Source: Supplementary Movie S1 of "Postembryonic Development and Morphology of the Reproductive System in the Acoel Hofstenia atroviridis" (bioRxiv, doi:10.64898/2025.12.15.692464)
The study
The authors collect this small marine acoel worm from coralline algae in tide pools at Misaki, Japan, rear it in the laboratory, and describe the growth and anatomy of its reproductive organs by body size, using histology, antibody staining and behavioural observation.

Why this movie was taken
It belongs to the part on copulatory behaviour. It shows live, whole, unlabelled worms in seawater in what appears to be a rearing container. It is a single colour view with no fluorescent marker; the worms are naturally uniform dark brown and appear as dark elongated bodies, and the pale curved bands appear to be part of the container. Several worms can be in view, and the field of view shifts between the first and last frames. Individual body sizes, frame interval, playback speed and scale are not given; there is no printed clock or scale bar.

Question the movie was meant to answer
How do worms of this species behave towards one another when they meet, and what does each individual do during and after contact?

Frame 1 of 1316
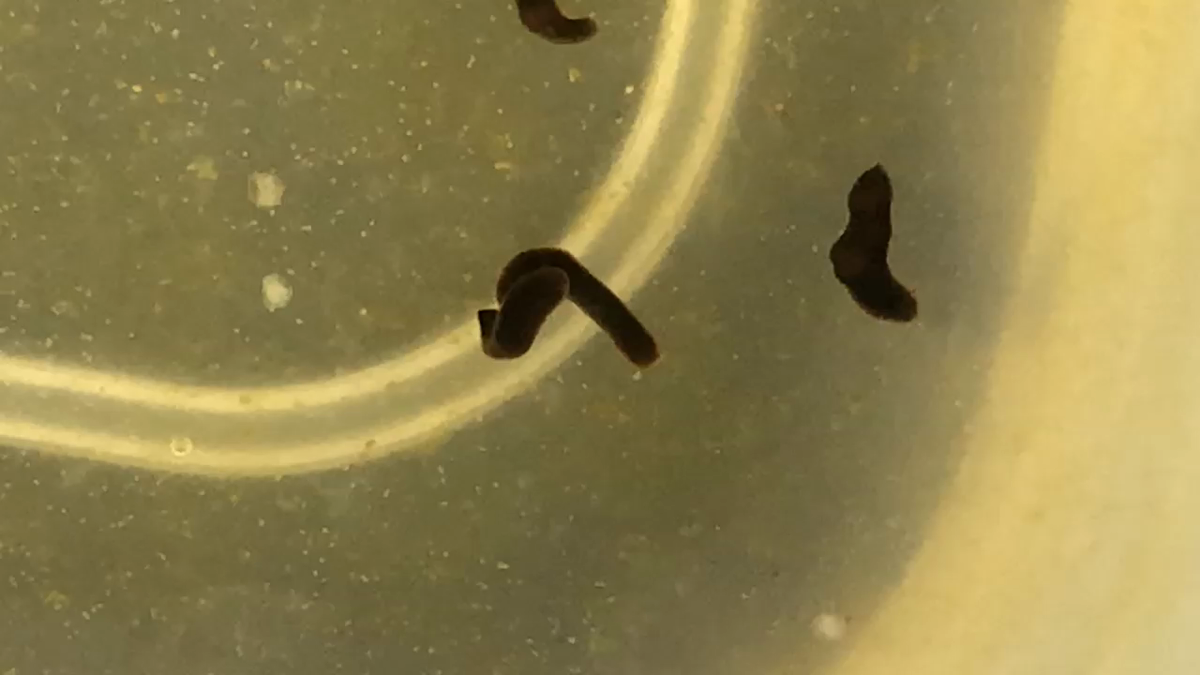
Hofstenia atroviridis is a small acoel, built from a ciliated epidermis over a muscular body wall, with parenchyma inside and no body cavity. From work on acoels in general, cilia drive the gliding, while circular, longitudinal and diagonal muscles bend, shorten and twist the body under a diffuse nerve net and an anterior brain. Acoels are typically hermaphrodites with internal fertilization, so each mature worm could act as sperm donor, recipient or both. In Hofstenia the male copulatory organ lies at the front, close to the mouth, so mating requires a worm to bring its anterior end against a partner. The movie asks what each animal does during and after such contact.

Two worms appear to be already in contact: a long one arches into a hook, and a thicker, shorter-looking one lies bent across its curve. Such sharp bends imply strong one-sided contraction of body-wall muscle rather than plain gliding. A single folded worm is hard to exclude where the dark bodies overlap. A third worm lies apart, gently bent and wider at mid-body, and a fourth is only partly in view. Contact alone does not establish mating; a chance crossing, or an attack in this predatory genus, would look similar, and no copulatory organ or sperm transfer is visible.

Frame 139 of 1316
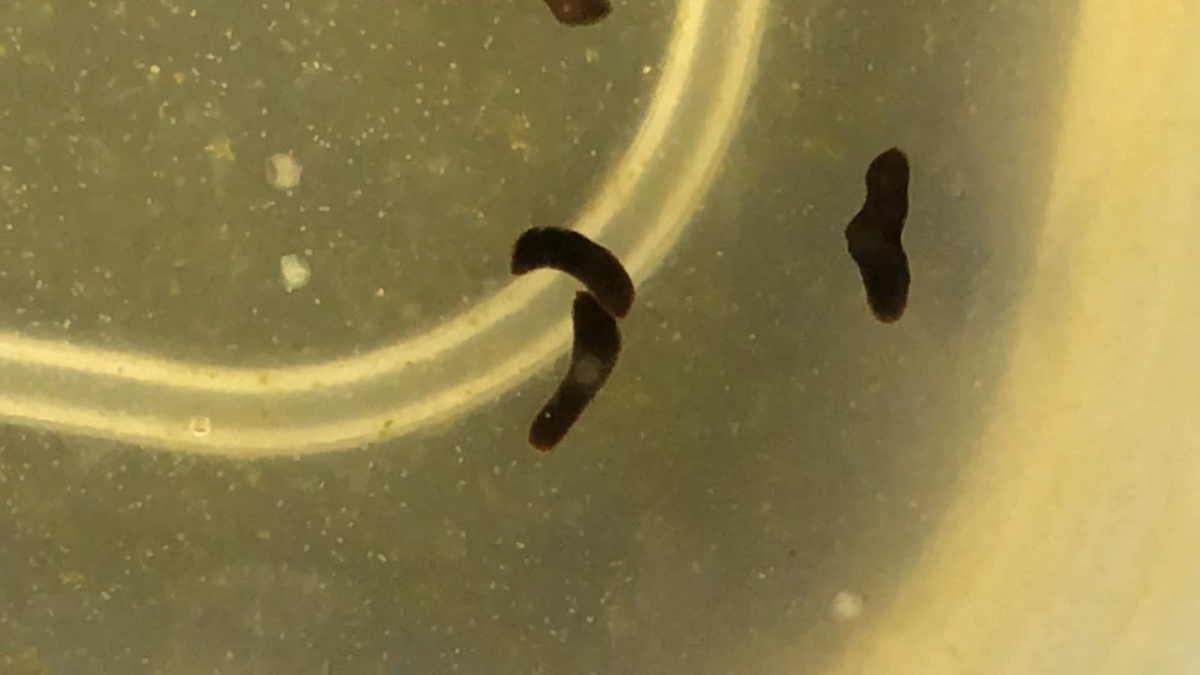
The hooked pair resolves into two separate worms, ruling out the single folded animal I could not exclude; the "shorter" one was partly hidden by overlap. The lower worm slides out from beneath its partner, blunt end leading, then straightens and travels on. The steady progress suggests ciliary gliding, with muscle adjusting body shape. The pale patch along its back stays roughly fixed relative to the dish, so it is unlikely to be an egg or sperm mass.

The upper worm first stays arched with its tapered end curled under, then begins to uncurl. If blunt ends are heads, as is typical in Hofstenia, its head remains at the departing worm's rear and shifts after it late in the interval. That asymmetry suggests one worm following another, probably by touch or chemical cues, which fits courtship but also predatory probing or slow disengagement. No penetration or sperm transfer is visible. The isolated worm merely straightens in place.

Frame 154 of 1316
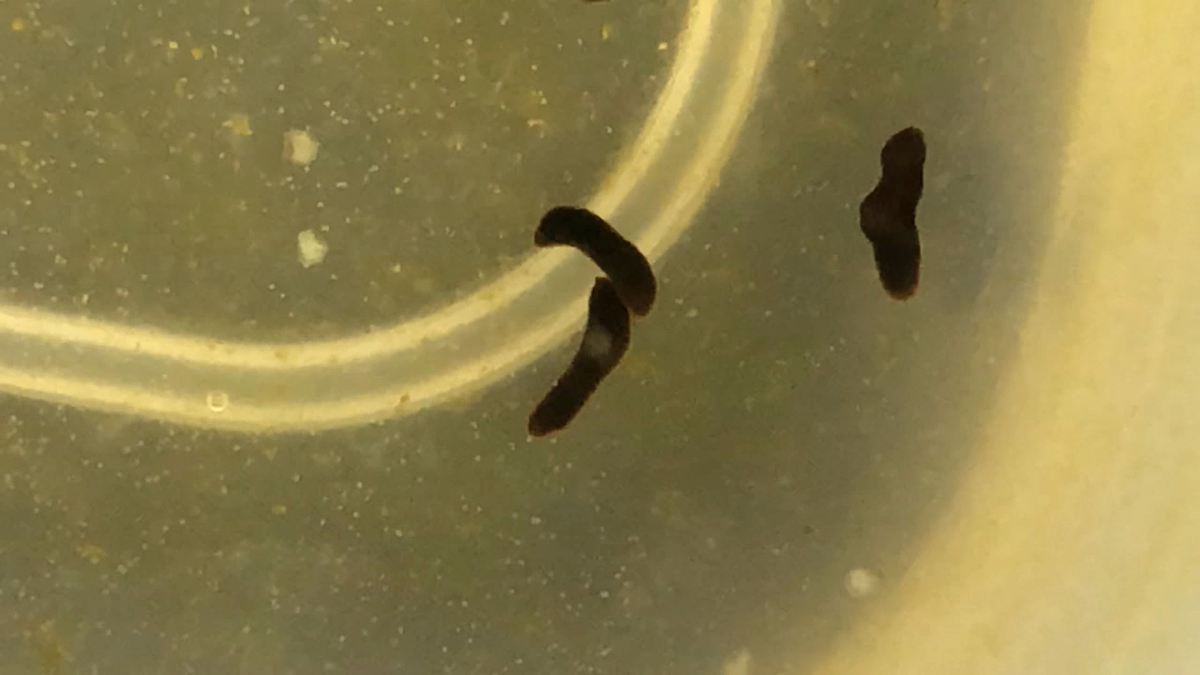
The trailing worm keeps pursuing its partner instead of letting contact lapse. Once drift of the whole field is discounted, its presumed head advances and comes to lie a little farther along the flank of the leading worm's rear, while its opposite end hardly moves. The trailing body is therefore lengthening and opening its arch, probably as longitudinal muscle on the inner side of the bend relaxes and circular muscle extends the front, with cilia adding traction.

The leading worm glides on slowly, its front advancing slightly more than its rear, with no recoil or sharp contraction. That weakens a damaging attack as the explanation, though gentle predatory probing remains possible. Sustained contact between head and hind body fits following before copulation, since the male organ lies near the front in Hofstenia, but the frames show no attachment or sperm transfer. The isolated worm essentially stays put, so the movement is confined to the pair.

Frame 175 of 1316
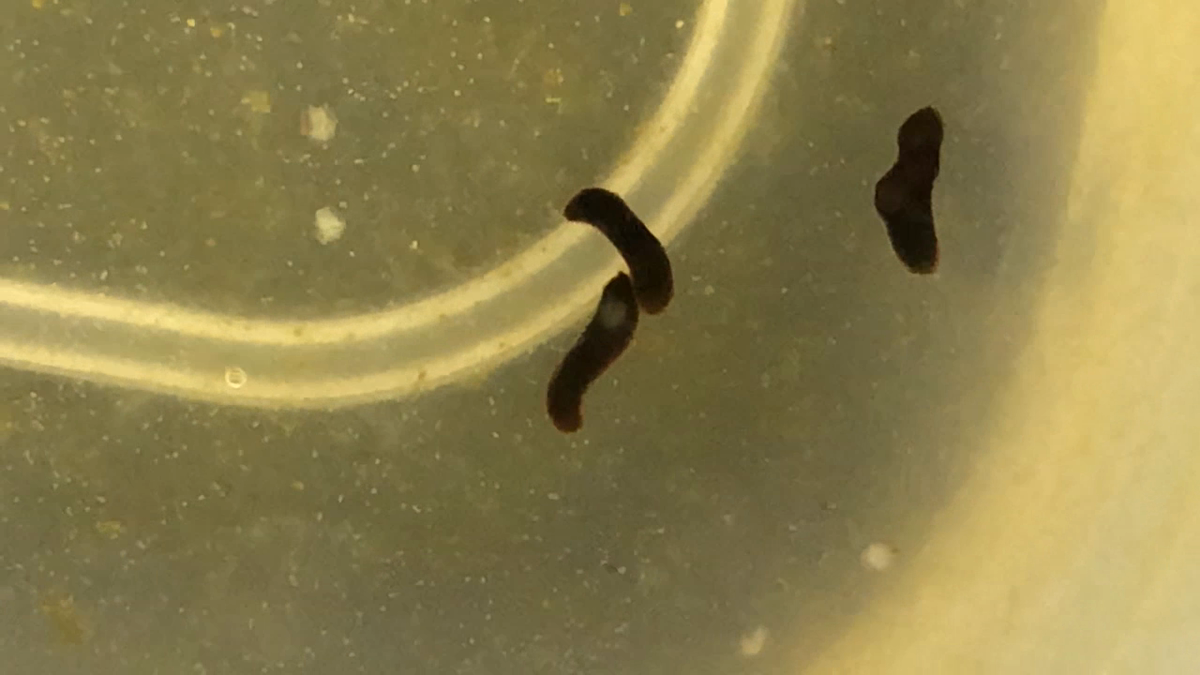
The leading worm begins to steer, bending its front toward the side where its follower lies. With field drift discounted, its rear still glides forward while its front swings out of line, turning a nearly straight body into a shallow S. This probably reflects longitudinal muscle shortening on one side of the anterior body, under brain and nerve-net control, while cilia continue the propulsion. The bend develops gradually, so it looks like steering rather than an escape contraction.

The follower keeps pace: its presumed head stays beside the leader's rear and gains only slightly along it. Its opposite end now advances too, so its travel is no longer mainly extension of the front but includes gliding by the whole body.

The leader's turn might be a response to touch, an early move toward reciprocal contact, or ordinary exploration; its head has not reached the follower. No attachment or sperm transfer is visible, and the isolated worm stays put.

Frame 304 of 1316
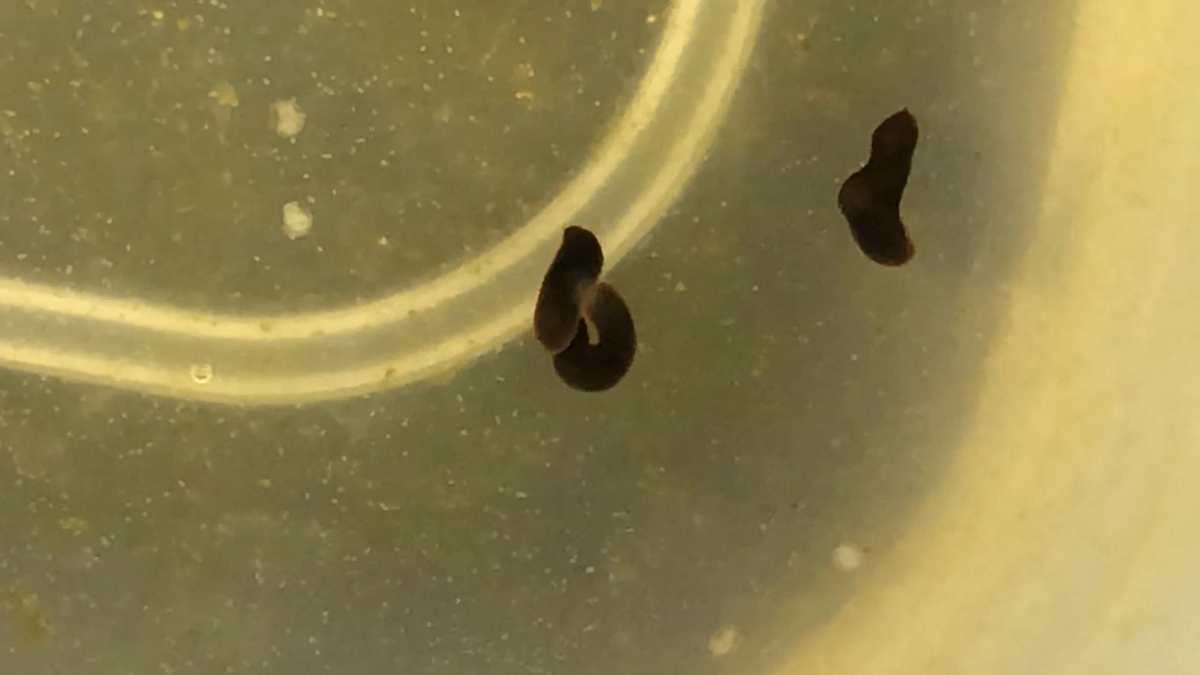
The pair moves from one-sided following to mutual coiling, which supports the earlier possibility that the leader's turn led to reciprocal contact. The follower first glides forward along the leader's flank. The leader then curls its front into a C until their presumed heads meet. They do not stay head to head: the follower shortens, thickens and folds its front across the leader's rear to the far side, while the leader's front passes free and then curls back against the follower's body. Each head end now lies against its partner's body.

Both worms probably hold these bends by contracting longitudinal muscle along the inner side, guided by touch or chemical cues. With the copulatory organ near the front, this posture could allow mutual mating attempts, though mutual probing or biting remains possible. Neither animal recoils, but insertion and sperm transfer are not visible. The isolated worm only bends slightly, so the strong response is confined to the touching pair.

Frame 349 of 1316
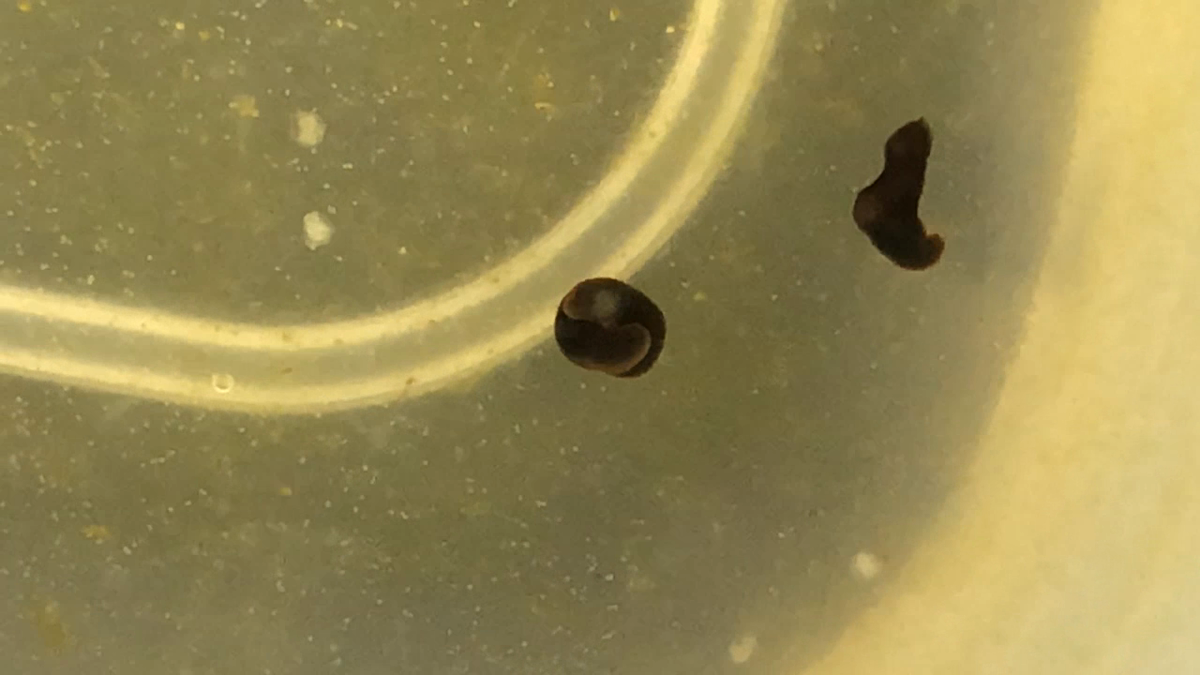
The two worms tighten their loose coil into a compact, nearly symmetrical disc, each curled around the other. The former follower, whose rear was still fairly straight, progressively bends into a C. Its presumed head slides across the leader's curved body, closing the gap between them, while the leader's head advances over the follower's rear. By the end both blunt heads overlie the partner's hind region. The change is gradual, so it is probably sustained longitudinal contraction along each inner flank, with touch from each body reinforcing the other's bend.

This reciprocity strengthens the mating interpretation over one-sided attack: both heads are placed where an anterior male organ could reach the partner, and neither worm pulls away. Insertion and sperm transfer remain unseen. The pale spot over the pair keeps its place in the dish as the bodies shift, so it is probably not ejaculate or an organ. The isolated worm merely hooks one end, showing that bending alone does not require a partner.

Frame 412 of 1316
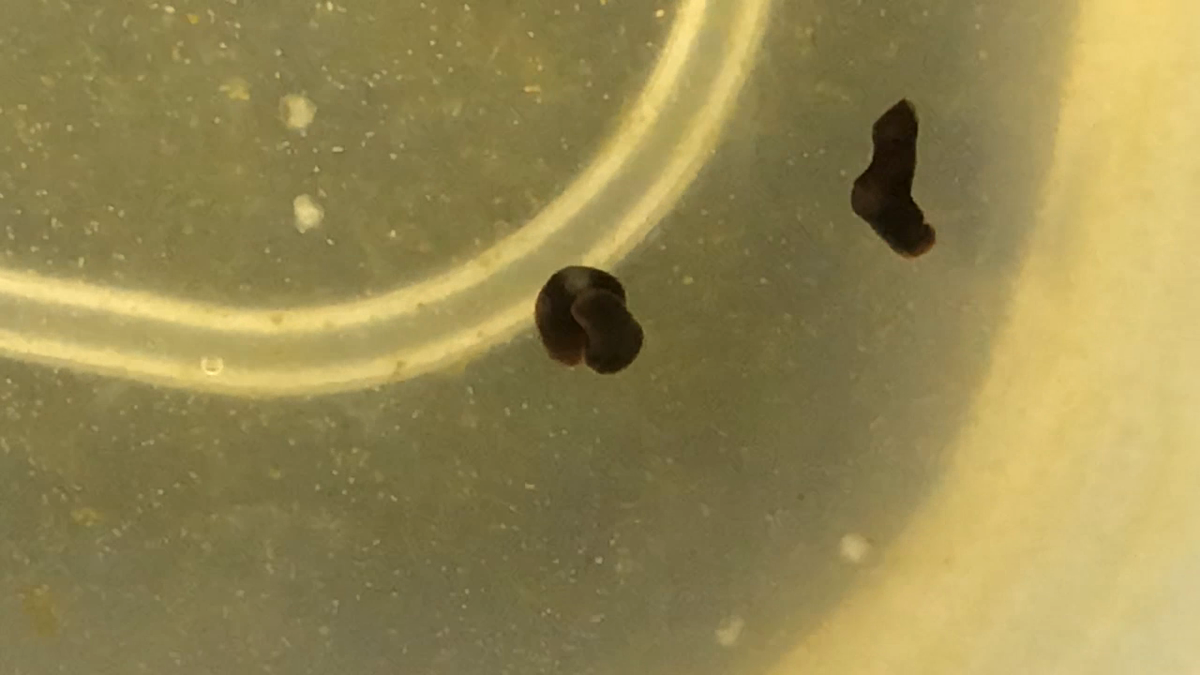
The coiled pair turns as a unit, rotating roughly a quarter turn while each presumed head stays against its partner's hind region. Both heads travel forward around the circle, so the likely drive is ciliary gliding by two worms whose bent bodies convert forward motion into rotation, with longitudinal muscle on each inner flank holding the curl. The turn starts briskly, slows midway and picks up again, so neither worm stops propelling.

The disc then loosens into two lobes. One worm keeps a C-shape, while the other, short and bean-shaped, lies more exposed, its presumed head over the partner's rear, which no longer wraps around its outer flank. This could be a shift into a better mating position, or partial relaxation before separation; the frames cannot yet decide.

Contact outlasting the rotation argues against a chance crossing, but insertion and sperm transfer remain hidden. The isolated worm stays put and only opens its hook slightly, so the circling is confined to the pair.

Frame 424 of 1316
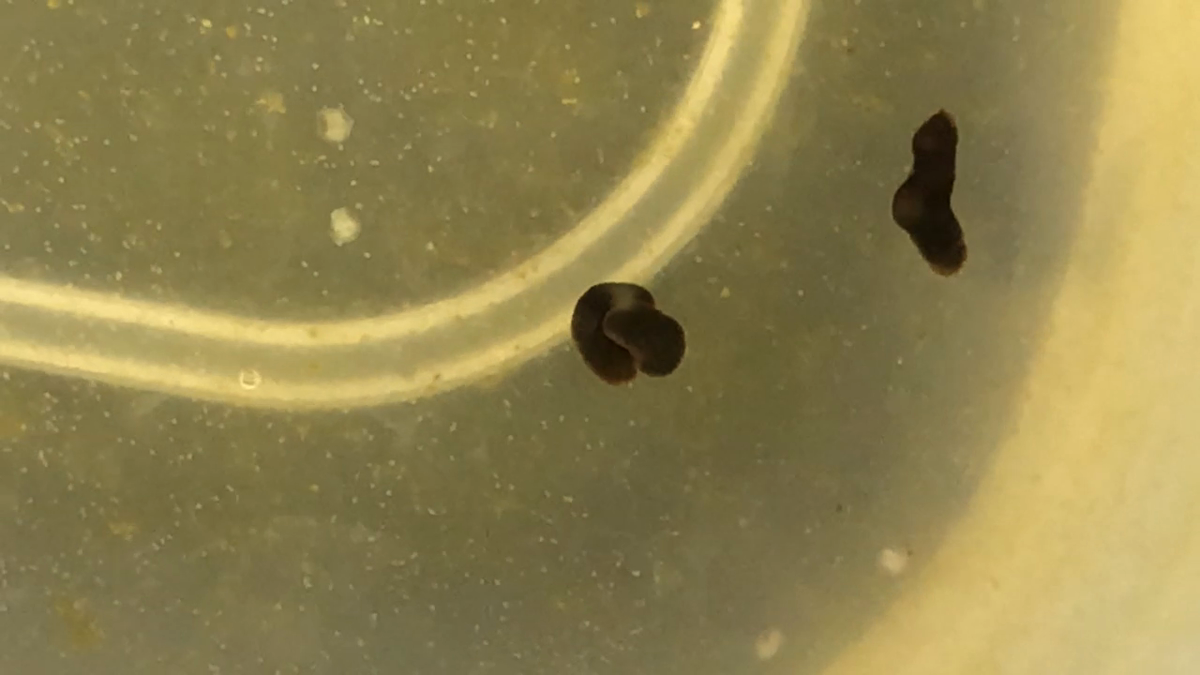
The two worms stay pressed together, while the exposed bean-shaped worm pivots slowly and steadily against its C-shaped partner. With field drift discounted, its outer end swings away from the partner's free end, and its inner end stays tucked into the partner's curve. The C-shaped worm turns slightly the same way, so its free end now projects past the pair and the notch between the bodies widens. Cilia could supply this slow turning, with small changes in longitudinal muscle tone shifting one body on the other.

The anchored contact fits a change of mating position, or early loosening, better than active withdrawal, since neither worm extends away. Friction between overlapping bodies could hold that contact just as well as copulation, and no insertion or sperm transfer is visible.

The isolated worm stays in place and finishes opening its hooked end, probably by relaxing the muscle on the inner side.

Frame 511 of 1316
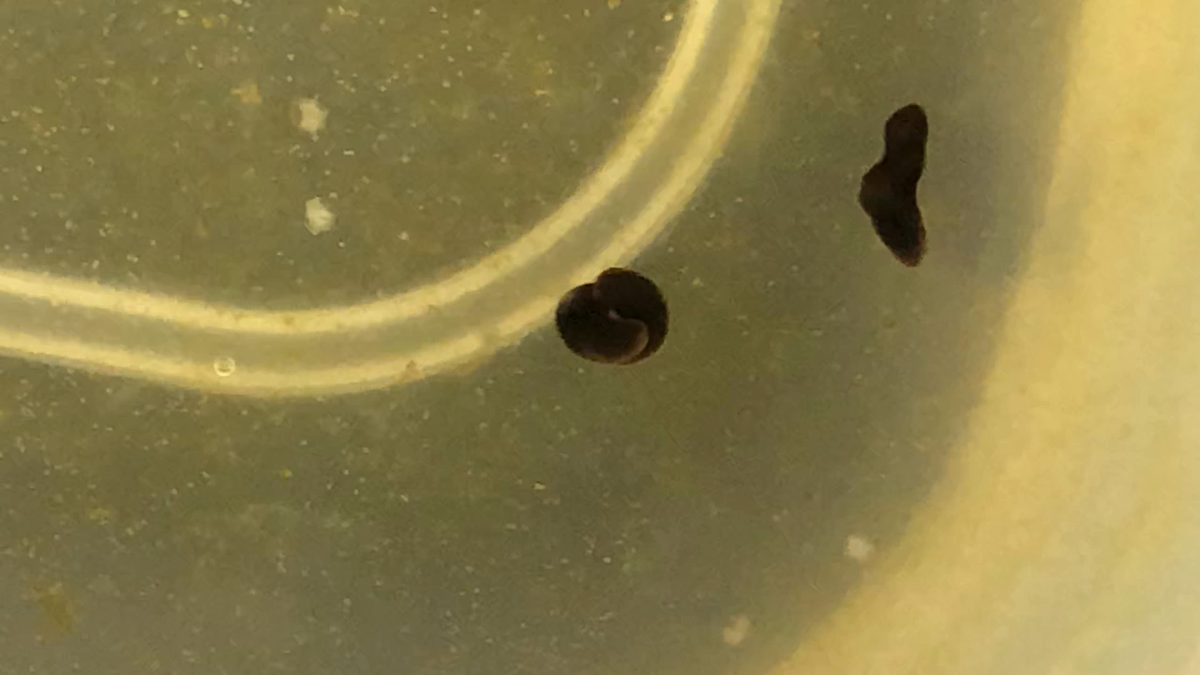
The pair resumes rotating together and packs back into a compact disc, so the earlier loosening was probably repositioning within one continuous embrace rather than the start of separation. The bean-shaped worm's outer end sweeps through about half a turn, and its C-shaped partner's opening turns the same way. The turn nearly pauses late, then resumes as the bodies close up. Cilia on both worms probably drive it, while sustained longitudinal contraction along the inner flanks keeps them curled.

The bean's inner end remains inside the partner's curve throughout, and by the end the partner wraps it more closely. Such persistent, coordinated contact fits mating better than brief probing. Even so, mechanical interlocking of two curled bodies could produce the same co-rotation, and the underside, where any contact between copulatory organ and partner might occur, is hidden. No insertion or sperm transfer is visible.

The isolated worm stays in place with only slight bending, so nothing in the dish is turning the animals generally.

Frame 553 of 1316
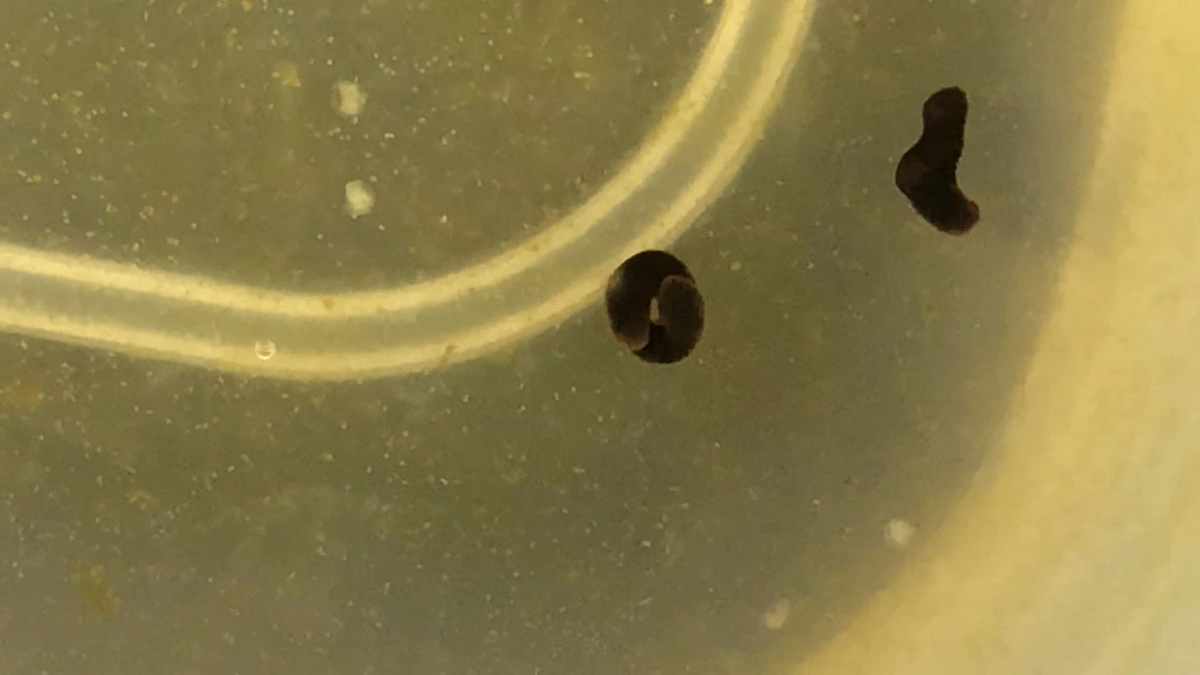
The two worms keep circling head-first in the same embrace, turning a little more than another quarter turn at a nearly steady pace. Both blunt, paler-edged ends are now clear. Each leads its own body around the ring while overlying the partner's hind region, so the bean-versus-C asymmetry was largely a matter of overlap and posture: the pair is again nearly reciprocal. Cilia driving each worm forward, with inner-flank longitudinal muscle holding the curl, would explain this shared direction.

The disc also opens into a ring: a small central gap appears early, closes, and reopens wider late in the turn. Its paleness matches the dish floor beside the pair, so it is most likely bare floor seen between the bodies; a thin clear secretion cannot be excluded. The worms therefore need not press along their whole inner flanks; they meet mainly where each head overlaps the other's rear. Any mutual insertion by anterior male organs would probably lie hidden there, but none is visible.

The isolated worm stays put, bending one end further sideways.

